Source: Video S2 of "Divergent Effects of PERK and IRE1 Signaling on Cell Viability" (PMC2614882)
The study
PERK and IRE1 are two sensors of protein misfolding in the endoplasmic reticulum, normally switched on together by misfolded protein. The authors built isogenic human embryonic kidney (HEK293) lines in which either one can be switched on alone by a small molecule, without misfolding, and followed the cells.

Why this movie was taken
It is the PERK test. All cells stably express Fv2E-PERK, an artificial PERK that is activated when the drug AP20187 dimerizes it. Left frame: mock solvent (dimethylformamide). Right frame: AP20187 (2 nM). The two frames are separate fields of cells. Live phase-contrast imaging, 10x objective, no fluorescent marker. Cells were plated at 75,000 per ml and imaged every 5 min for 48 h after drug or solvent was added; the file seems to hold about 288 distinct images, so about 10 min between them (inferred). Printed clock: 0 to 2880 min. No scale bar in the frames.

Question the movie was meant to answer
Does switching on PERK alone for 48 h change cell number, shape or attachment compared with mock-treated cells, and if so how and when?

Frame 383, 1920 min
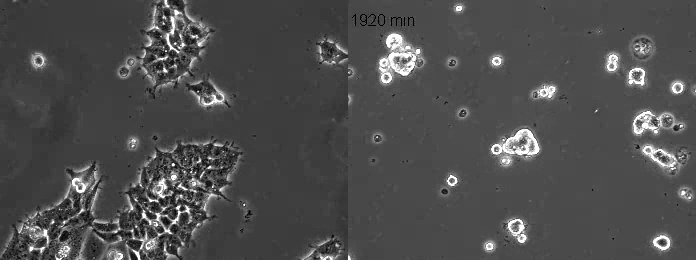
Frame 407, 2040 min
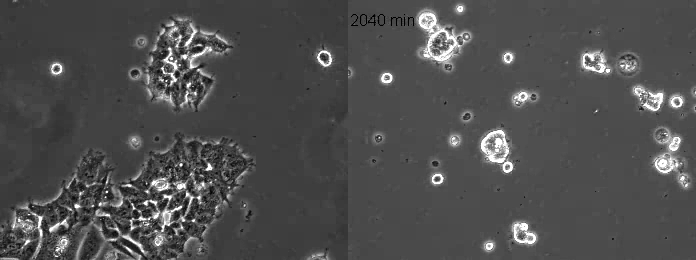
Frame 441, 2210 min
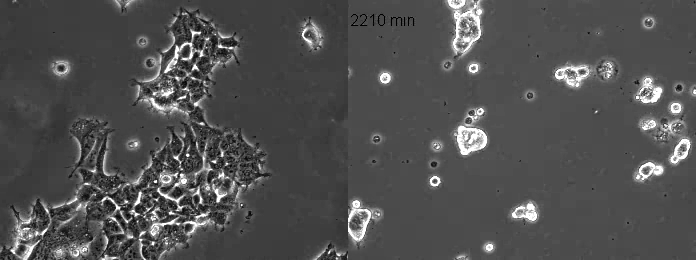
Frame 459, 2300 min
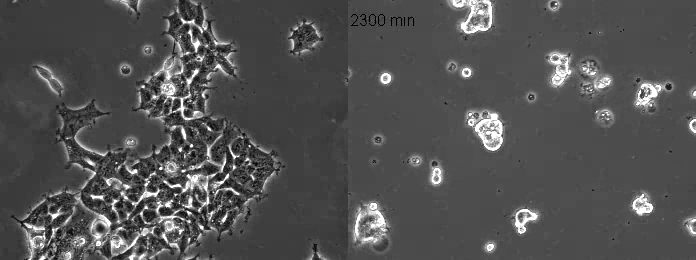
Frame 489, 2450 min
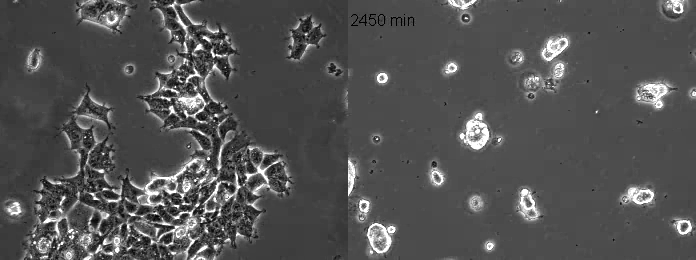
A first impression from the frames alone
Cell contact may have opposite effects: it accompanies stable spreading in mock and loss of spreading under PERK. Frames: the two best-spread treated units both become compact around contact. The cornered granular cell is spread at 1810 min and compact in a shared mass at 1895. The flat right-hand group is spread at 2670 min and rounded at 2715, when the chain touches it. At 2750 min, with the chain gone, its outline is polygonal and less refractile again, but it is compact at 2795 without contact. Mock singles spread and round repeatedly, while mock cells that join colonies usually stay flat. Inference: if PERK weakens substrate adhesion more than cell-cell adhesion, contact would shift the balance toward compaction. There are only two events, and earlier touches near 1675 and 1760 min did not cause rounding, so this is a hypothesis.

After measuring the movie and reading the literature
No sign that contact rounds up PERK-activated cells
Two treated cell groups did shrink around the time neighbours touched them, but in one treated and one mock field contact was not followed by more shrinkage than no contact in the main test, so the proposed reversal under PERK is unsupported, though a rare effect of brief touches cannot be excluded.

First, what limits the answer. The main contact test contains neither event that prompted the idea; a second test that does include the clearer event came out positive in both treated and mock fields, but is confounded. Cadherin and adhesion tests cannot be done from this movie.

When PERK is switched on, these HEK293 cells spread poorly and end as compact clusters. The first reader proposed that contact stabilises spreading in mock but makes treated units round up. Both episodes exist. In the first, a cell that was already shrinking meets a neighbour and the joined outline falls about 36% in 85 min, partly by overlap of halos. The second is clear: a flat group ignores one touch at 535, then rounds right after another at 540, from about 1500 to 863 px. A touch at 334, which the reader counted as harmless, was also followed by retraction.

But the same group had collapsed earlier, from 1597 to 908 px, with no new neighbour, and spread again. A nearby cell rounded for one frame alone, and was well spread while joined to a round neighbour.

Counting contacts that persist, 25 of 153 treated contacts ended with more than 20% area loss, 16% against 15% at matched times without contact; in mock 5 of 78, 6% against 5%. The contact effect did not differ between treated and mock: -0.013 [-0.103, +0.092]. An artificial 5% shrinkage of all treated contacts would have been seen; a large loss in one contact in ten would be caught in 88% of trials in treated, only 36% in mock.

For touches that release, 35 of 125 treated and 16 of 50 mock contacts were followed by loss, above controls in both. Running the treated field backwards gave as much (43 of 133), and all 35 treated losses involved units in several pieces. Of 17 late treated losses viewed, I judge 2 to be true retraction of a spread cell: the 334 touch and event 2. This does not show a reversal under PERK, but leaves room for rare touch-triggered retraction.

Tunicamycin, 69 contacts, shows the opposite sign with similar clusters; the IRE1 movie has too few.

The paper reports retraction and detachment under PERK but does not analyse contact (all four figures). Rounding after partial adhesion loss is known in HeLa; applying it here is inference. My conclusion, for one treated and one mock field: mostly spread-and-round cycling of weakly attached cells; contact reversal is unsupported.

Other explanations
1. Sign reversal under PERK (substrate adhesion weaker than cell-cell adhesion): about 6%. For: event 2, the f334 touch, weak event 1. Against: no excess in 153 treated contacts; treated minus mock -0.013 [-0.103, +0.092]; the touch-and-release excess is not larger in treated than mock (-0.037 [-0.213, +0.106]); tunicamycin opposite in sign.
2. Brief touches mechanically trigger retraction in a minority of weakly attached units, whether or not PERK is on: about 15%. For: abrupt 540-541 rounding; retraction after the 334 touch; excess in both fields. Against: the 535 touch did nothing; treated time reversal gives the same excess; most late losses are pieces separating.
3. Halo or outline artefact: contributes to event 1 and to the touch-and-release numbers; does not explain event 2.
4. Mitotic rounding: not excluded for single cells; unlikely for a multi-body unit (inference).
5. Splice or focus jump: not seen at 509-511 or 540-541; surroundings stay continuous.

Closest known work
Nearest, opened: PMC2614882 (source). Same: retraction and detachment under PERK. Differs: no contact analysis. What is left as new is only the contact dependence, which the counts do not support.
PMC10165398 (opened in passages): partial loss of substrate adhesion triggers cortical remodelling that rounds interphase HeLa cells. Same: interphase rounding. Differs: no PERK, no contact trigger.
PMC11665954 (opened in passages): PERK is needed for vinculin and tensin recruitment in glioblastoma stem cells. Same: PERK and adhesion. Differs: loss of PERK, opposite direction.
PMC3055898 and PMC6361217 (abstract openings only): Rac1 on cadherin contact; spheroid formation. No PERK.
Six searches showed no paper on a PERK-dependent contact response.

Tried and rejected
Came out against my reading: touch-and-release test, 500-2500 px, outcome at 50 min. First version: treated 35/125 below 0.8, excess +0.118 [+0.041, +0.207], late +0.151 [+0.055, +0.252]; mock 16/50, +0.180 [+0.063, +0.331], and mock median area -0.107 [-0.186, -0.009]; treated median -0.004 [-0.051, +0.013]. An area cap was applied to contacts only. With the cap on both: treated 35/125, +0.110 [+0.034, +0.203]; late 17/45, +0.132 [+0.039, +0.233]; mock 16/50, +0.150 [+0.041, +0.309]. Reversed movie: treated 43/133, +0.191 [+0.103, +0.285]; mock 13/46, +0.071 [-0.091, +0.234]. Forward minus reversed: treated -0.079 [-0.207, +0.047]; mock +0.086 [-0.123, +0.307]. All 35 treated losses and 15 of 16 mock losses were in several pieces. I do not use it as evidence of contact-induced rounding, nor as proof of none.
Sensitivity of the merge test: a 5% shrinkage injected into every treated contact is resolved; a 40% loss in 10% of contacts is detected in 88% of trials in treated but only 36% in mock; in 25% of contacts, always in both. So a mock effect in about 10% could be missed.
Short-window merge test (15-20 min): treated 1.03, mock 1.02.
Late treated contact-free rate is 5/67 object-frames; the whole-movie rates (16/484, 47/1316) are alike, but these are distinct events over object-frames in selected units.
Following the granular cell by overlap jumped between objects; replaced by listing all objects. Failed runs: checks. No consecutive exact repeats. Cadherin block, calcium depletion and micropatterns cannot be run on a movie.

